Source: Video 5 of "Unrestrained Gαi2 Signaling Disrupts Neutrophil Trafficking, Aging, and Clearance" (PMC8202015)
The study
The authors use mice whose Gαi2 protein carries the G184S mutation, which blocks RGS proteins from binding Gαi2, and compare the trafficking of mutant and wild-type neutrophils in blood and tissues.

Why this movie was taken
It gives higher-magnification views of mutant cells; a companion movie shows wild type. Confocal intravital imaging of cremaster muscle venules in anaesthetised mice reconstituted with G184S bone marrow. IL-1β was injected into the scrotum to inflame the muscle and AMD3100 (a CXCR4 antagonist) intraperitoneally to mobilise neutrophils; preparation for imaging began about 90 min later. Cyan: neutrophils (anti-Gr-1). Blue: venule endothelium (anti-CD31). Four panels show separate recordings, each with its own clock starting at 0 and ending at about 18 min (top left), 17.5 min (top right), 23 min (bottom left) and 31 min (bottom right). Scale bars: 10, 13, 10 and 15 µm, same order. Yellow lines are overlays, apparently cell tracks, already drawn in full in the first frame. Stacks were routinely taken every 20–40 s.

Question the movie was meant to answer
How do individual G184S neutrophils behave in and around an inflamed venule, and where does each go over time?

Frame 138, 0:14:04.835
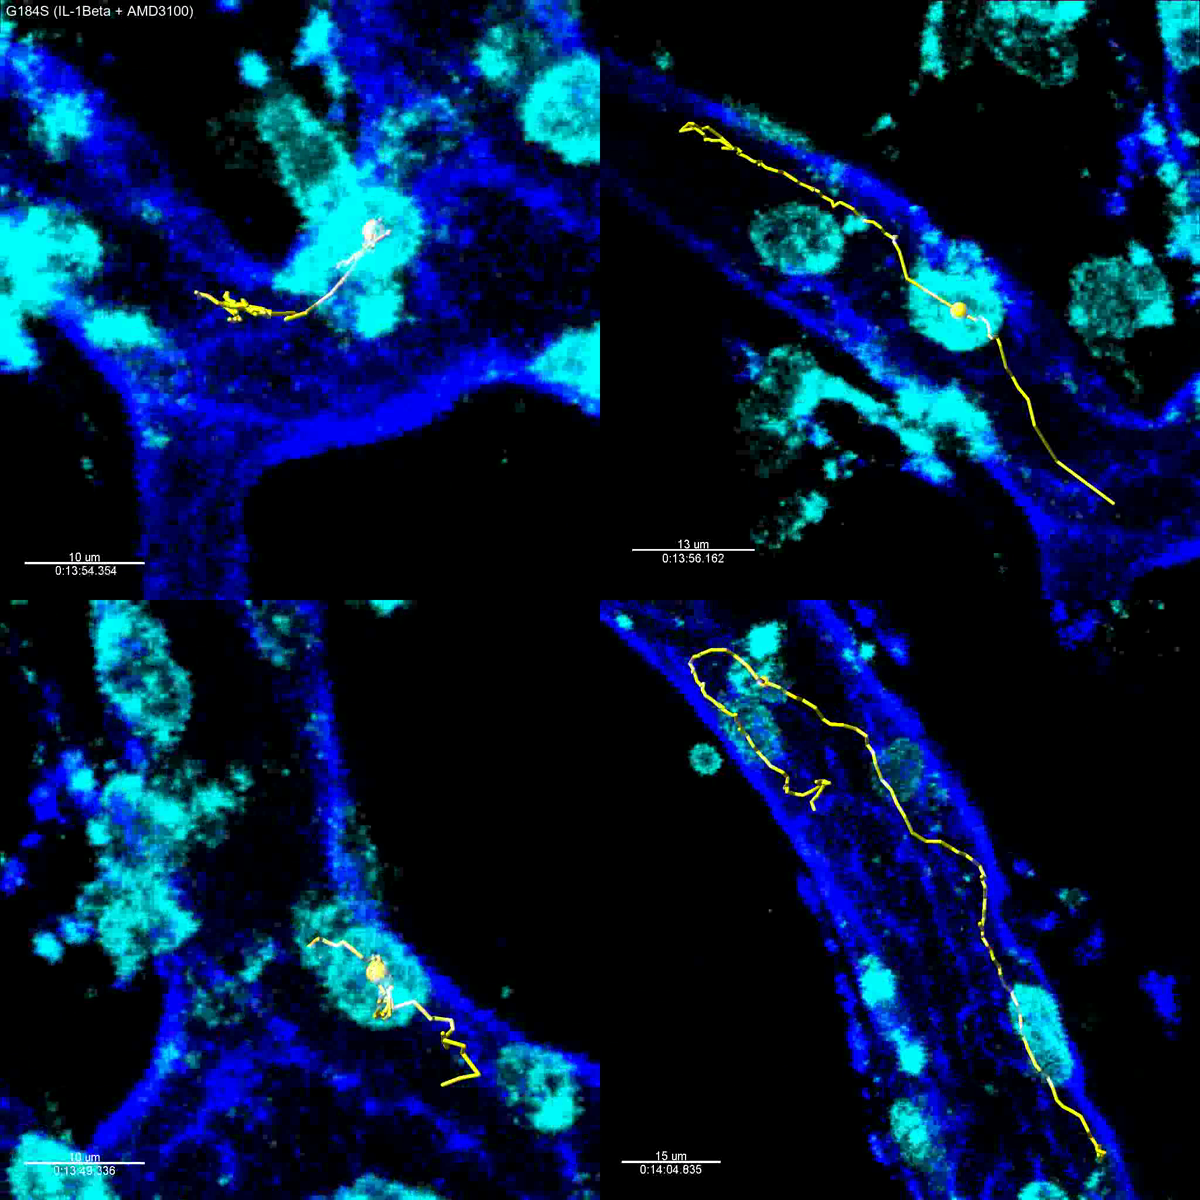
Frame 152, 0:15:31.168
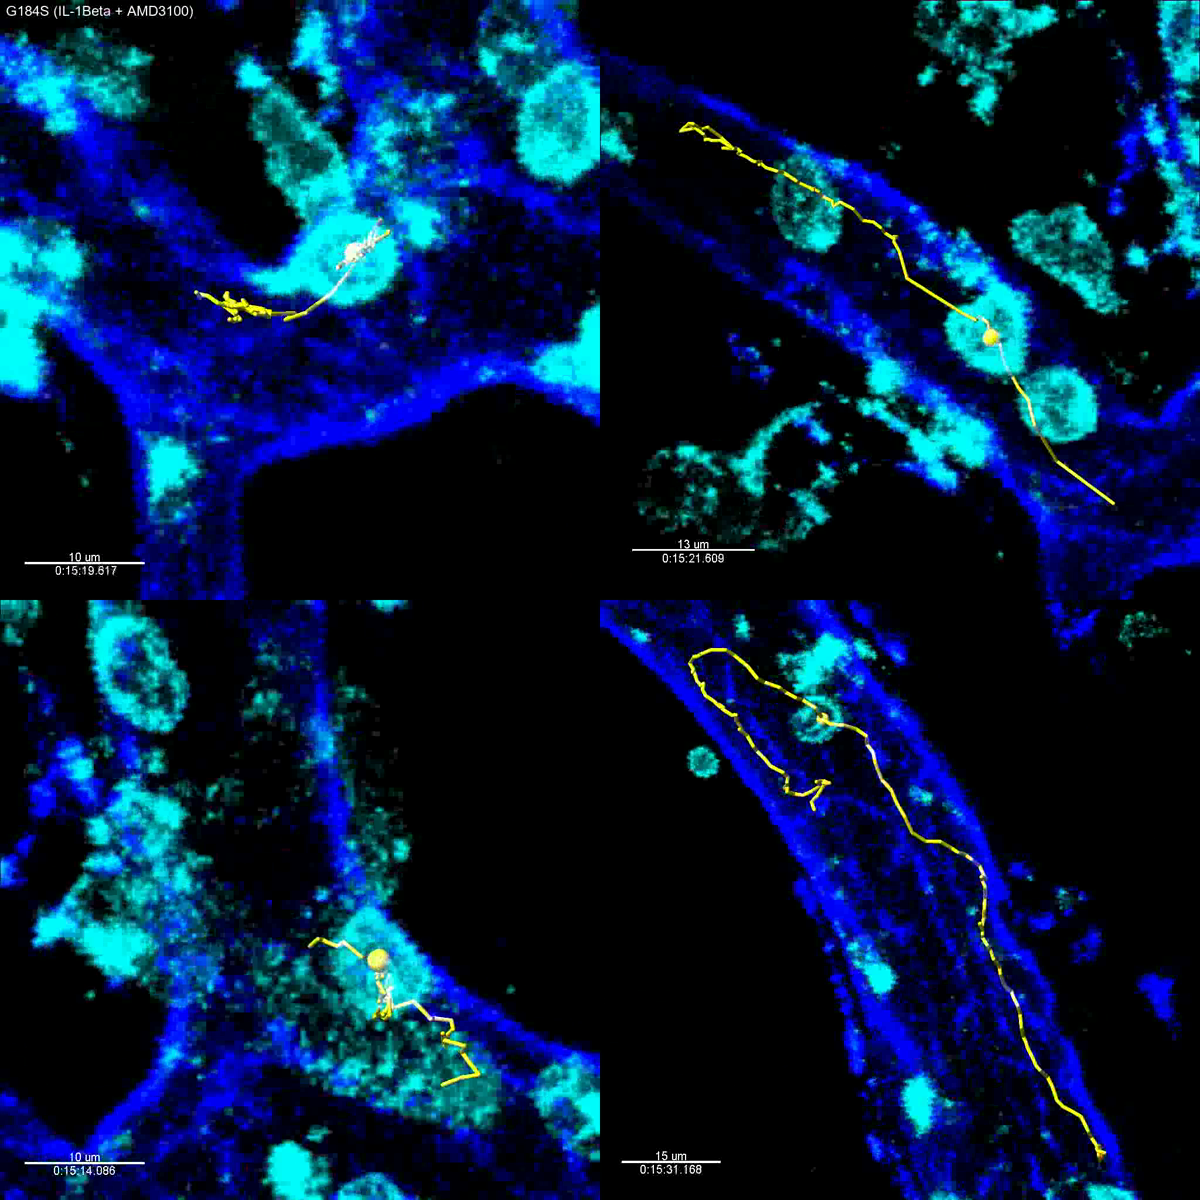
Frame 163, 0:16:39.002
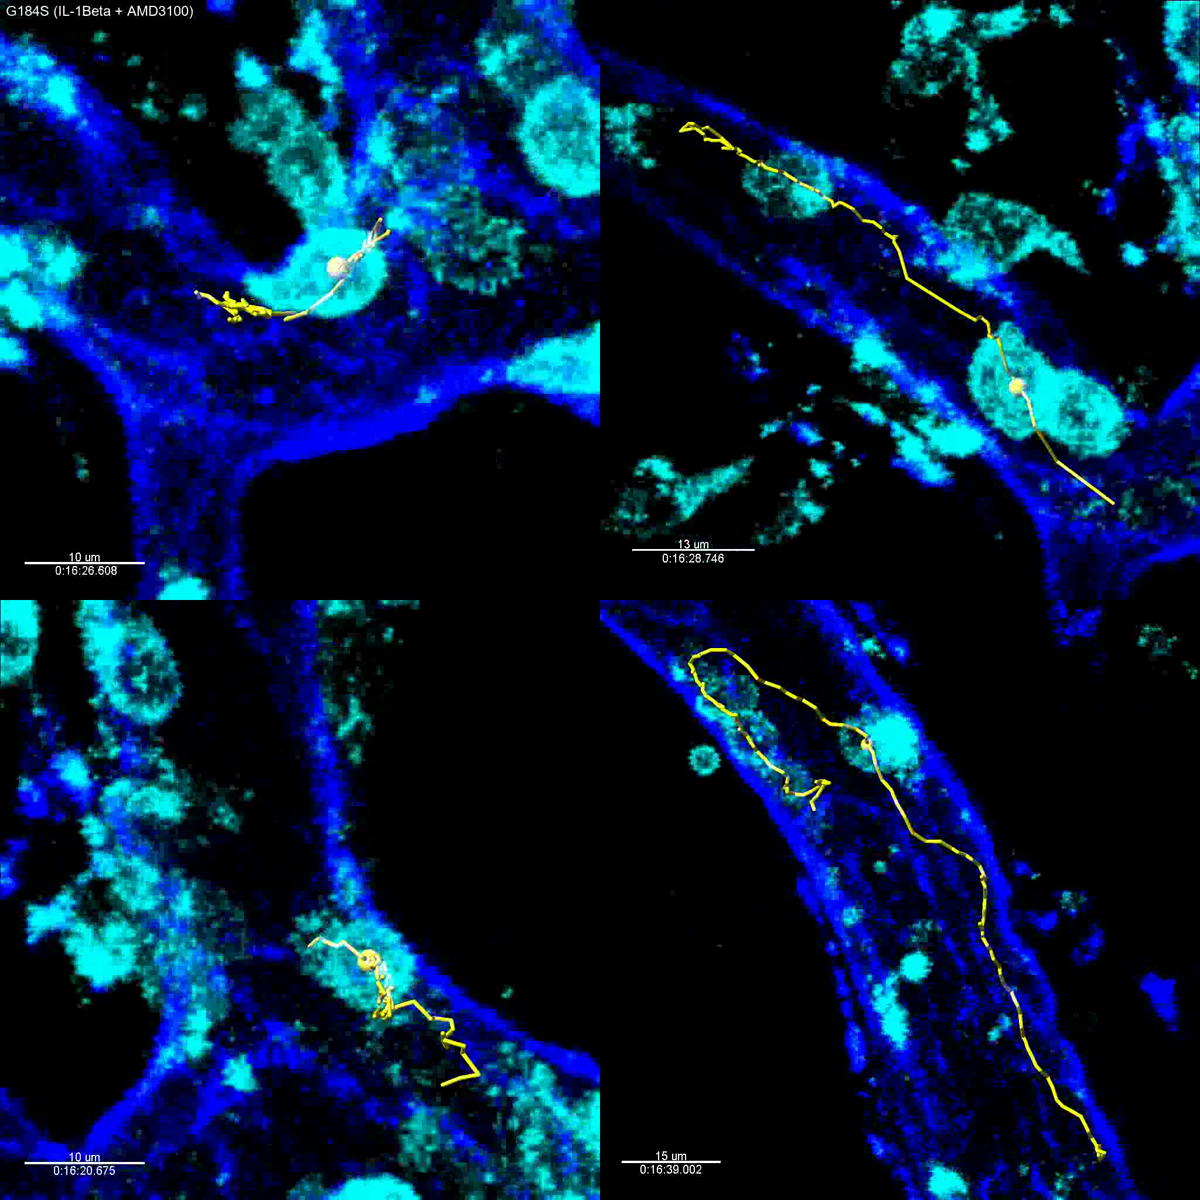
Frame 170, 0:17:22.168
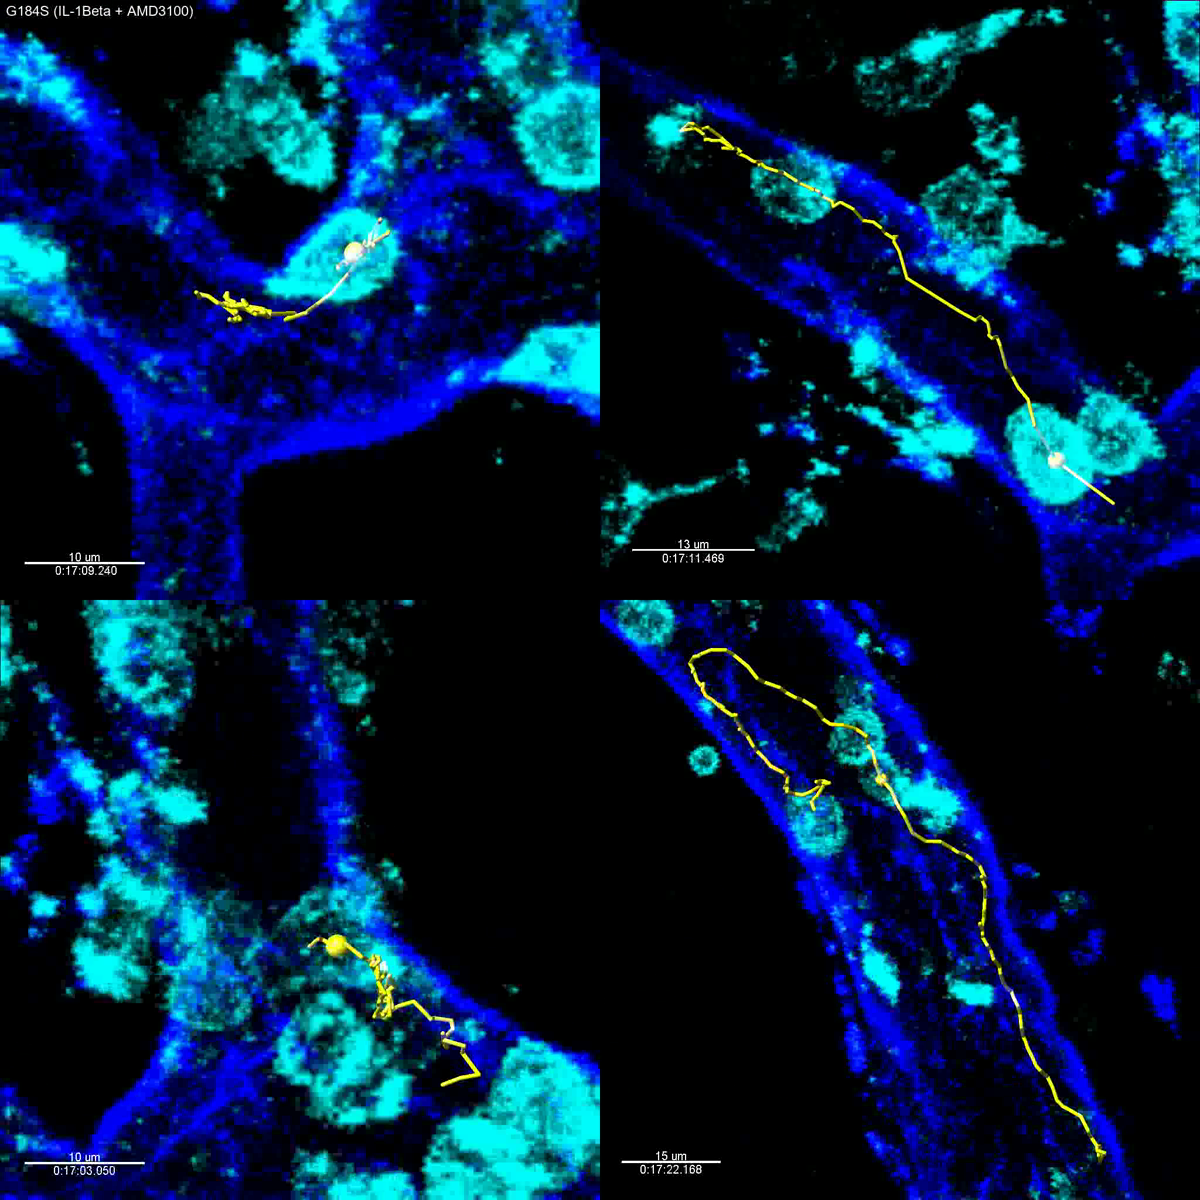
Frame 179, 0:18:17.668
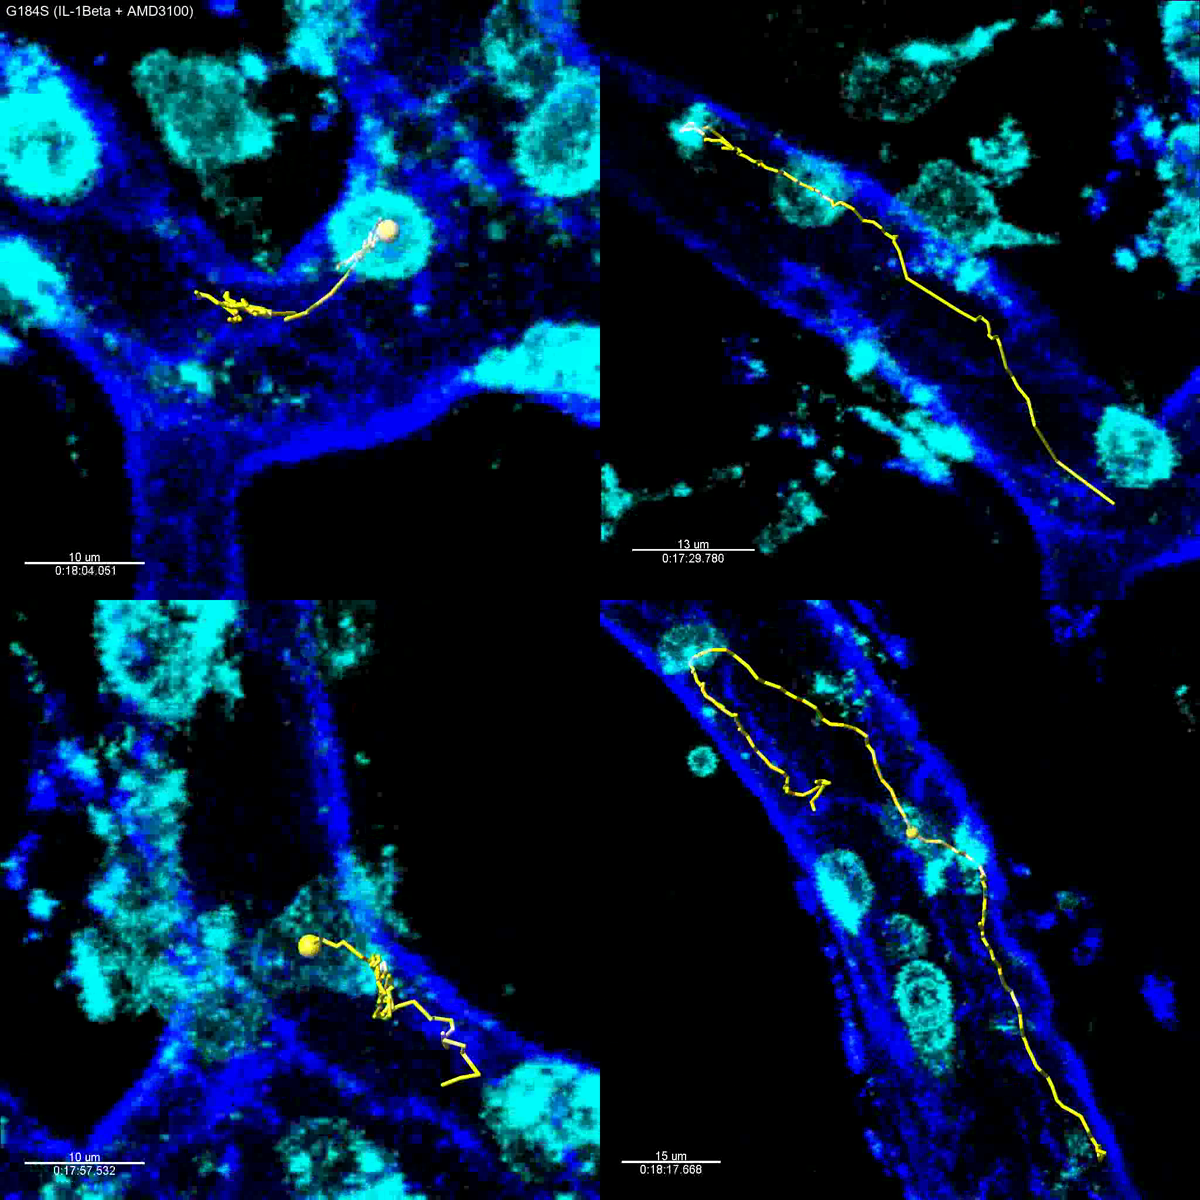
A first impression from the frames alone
Two neutrophils may leave in sequence through one exit site, including an earlier exit the notes miss. Seen: in frame 146 two round Gr-1 outlines flank the CD31 edge, one luminal and one dimmer outside. In frames 152-170 a dim outer body lengthens and shifts along the outside of the wall by very roughly 20 µm. In frames 206-231 the cell at the track's end spans the same stretch and ends outside. Inference: the same portal may be used twice about 6-7 min apart, so the exit site and not each cell's own search may set where mutant cells leave. Established: neutrophils can share preferred exit points and gaps between pericytes. Doubt: the luminal ring at frame 146 may be an unrelated passing cell, and depth is not resolved.

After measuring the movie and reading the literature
Two mutant neutrophils leave by one exit
In one recording, one mutant neutrophil sits at the vessel wall for about twelve minutes and leaves, and the tracked neutrophil parked beside it then pushes out at about the same place (one pair, seen in projection), a known "hot spot" behaviour that the authors point out only for normal cells.

What could not be tested comes first: the movie is a projection with a saturated CD31 display, so no section or pore can be examined, and there is only one pair of cells. Everything below concerns 2 exits at 1 site.

White blood cells leave inflamed venules at favoured places, and several may use one opening in turn. The first reader suggested that two mutant neutrophils do so in the lower-left recording. The pixels support the sequence, with corrections.

The first cell meets the wall far earlier than proposed. Dim Gr-1 signal approaches from the luminal side and overlies the CD31 edge by about 2 min, then stays as a crescent slightly protruding outside until about 14 min. Outside signal then rises roughly fourfold in half a minute as a luminal bump disappears. The body slides up the outside of the wall, its front covering about 18 um in a minute. By frames 157-162 nothing outside touches the site.

The tracked neutrophil is a second cell. It arrives at about 4-5 min, sits some 5 um away and keeps its brightness while the first leaves. It then spreads into a dim wedge against the wall over successive stacks, outside signal reappears, a dumbbell forms across the wall, and by about 22 min it is outside. In the clearest frames the two bulges are centred 1-2 um apart; in other frames the second cell's outer pieces scatter over several micrometres. Vessel drift was at most 0.5 um. Total signal at the site was not conserved, so identity rests on shape continuity. The ring inside the vessel at frame 146 is a passing cell.

I infer sequential use of one exit. The stronger claim, that the site rather than each cell's search fixes where mutants leave, is untested: the second cell was already parked there, and no genotype comparison was made.

The behaviour is ordinary for neutrophils. The paper's Video 4 legend describes two wild-type cells passing consecutively through a "hot spot", visible with a gap of about 6 min. Others report many neutrophils following one another through cremaster hot spots and stays of over 20 min under the endothelium, hot spots near mast cells, and followers in vitro. Figure 5 and Supplementary Figures 5 and 6 do not map exits. The source text reports long breaching times in mutants but does not mention this first cell or shared exits.

What remains is small: one G184S pair appears to share an exit as wild-type cells do. Z-sections at this wall and exit maps in both genotypes would settle it.

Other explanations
1. Two neighbouring holes, or different depths, overlapping in projection. For: depth is lost; a random second exit would fall within 2 um on this 45 um wall about 9% of the time, within 5 um about 22%, and more as B was parked beside it. Against: 1-2 um agreement in the clearest frames. About 13%.
2. A was already outside or lay over the vessel edge, and only crawled off. For: it is dim and its arrival is unresolved. Against: signal came from the luminal side at frames 10-19 and a luminal bump was lost as the outside grew. About 7%.
3. One cell throughout: A shed a fragment at 14-15 min and the rest left at 22 min, or the bright tracked cell left and the dim wedge is A's remainder. For: mutant fragmentation is reported in liver, and signal falls at frames 164-177. Against: no wedge beside the tracked cell at frames 150-159, the wedge grows out of the tracked cell, and A's outside area reached about 29 um2. About 4%.
4. Artefact. Drift at most 0.5 um, repeats removed. About 1%. Frames after 230 are a frozen last stack and were not used.

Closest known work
Nearest: PMC6456621 (opened, passages): cremaster hot spots defined by at least three successive neutrophils at one site, one or two per 100 um; cells may stay beneath endothelium over 20 min before leaving by a second hot spot. Covers both the reuse and cell A's 12 min stay; its threshold of three is not met here (2 cells). It credits Proebstl et al. with sequential use of one pericyte gap (not opened).
PMC8202015 (source, opened): two consecutive WT exits at a hot spot, same tissue and stimulus; differs in genotype.
PMC9672103 (opened, passages): cremaster hot spots commonly with more than three consecutive cells, about 70% close to mast cells.
PMC8437435 (opened, passages): once a neutrophil uses a junctional protrusion, others follow; in vitro.
PMC3448630 (abstract only): pericyte gaps and low-expression matrix regions.
Left as new: only that one G184S pair appears to do the same. Searches found no report of exit reuse by these mutants.

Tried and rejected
Frame 146 luminal ring as the first exiting cell: rejected, one stack only. CD31 pore: not readable, blue is saturated and cyan adds to it. Conservation of total Gr-1 signal as proof of identity: failed, signal falls then rises. Site-preference statistics: not meaningful with one pair and a pre-parked second cell. Video 3 as mutant control: too coarse. A small outside piece drifting up the wall at frames 197-206 could not be assigned to A's trail, B or a fragment.

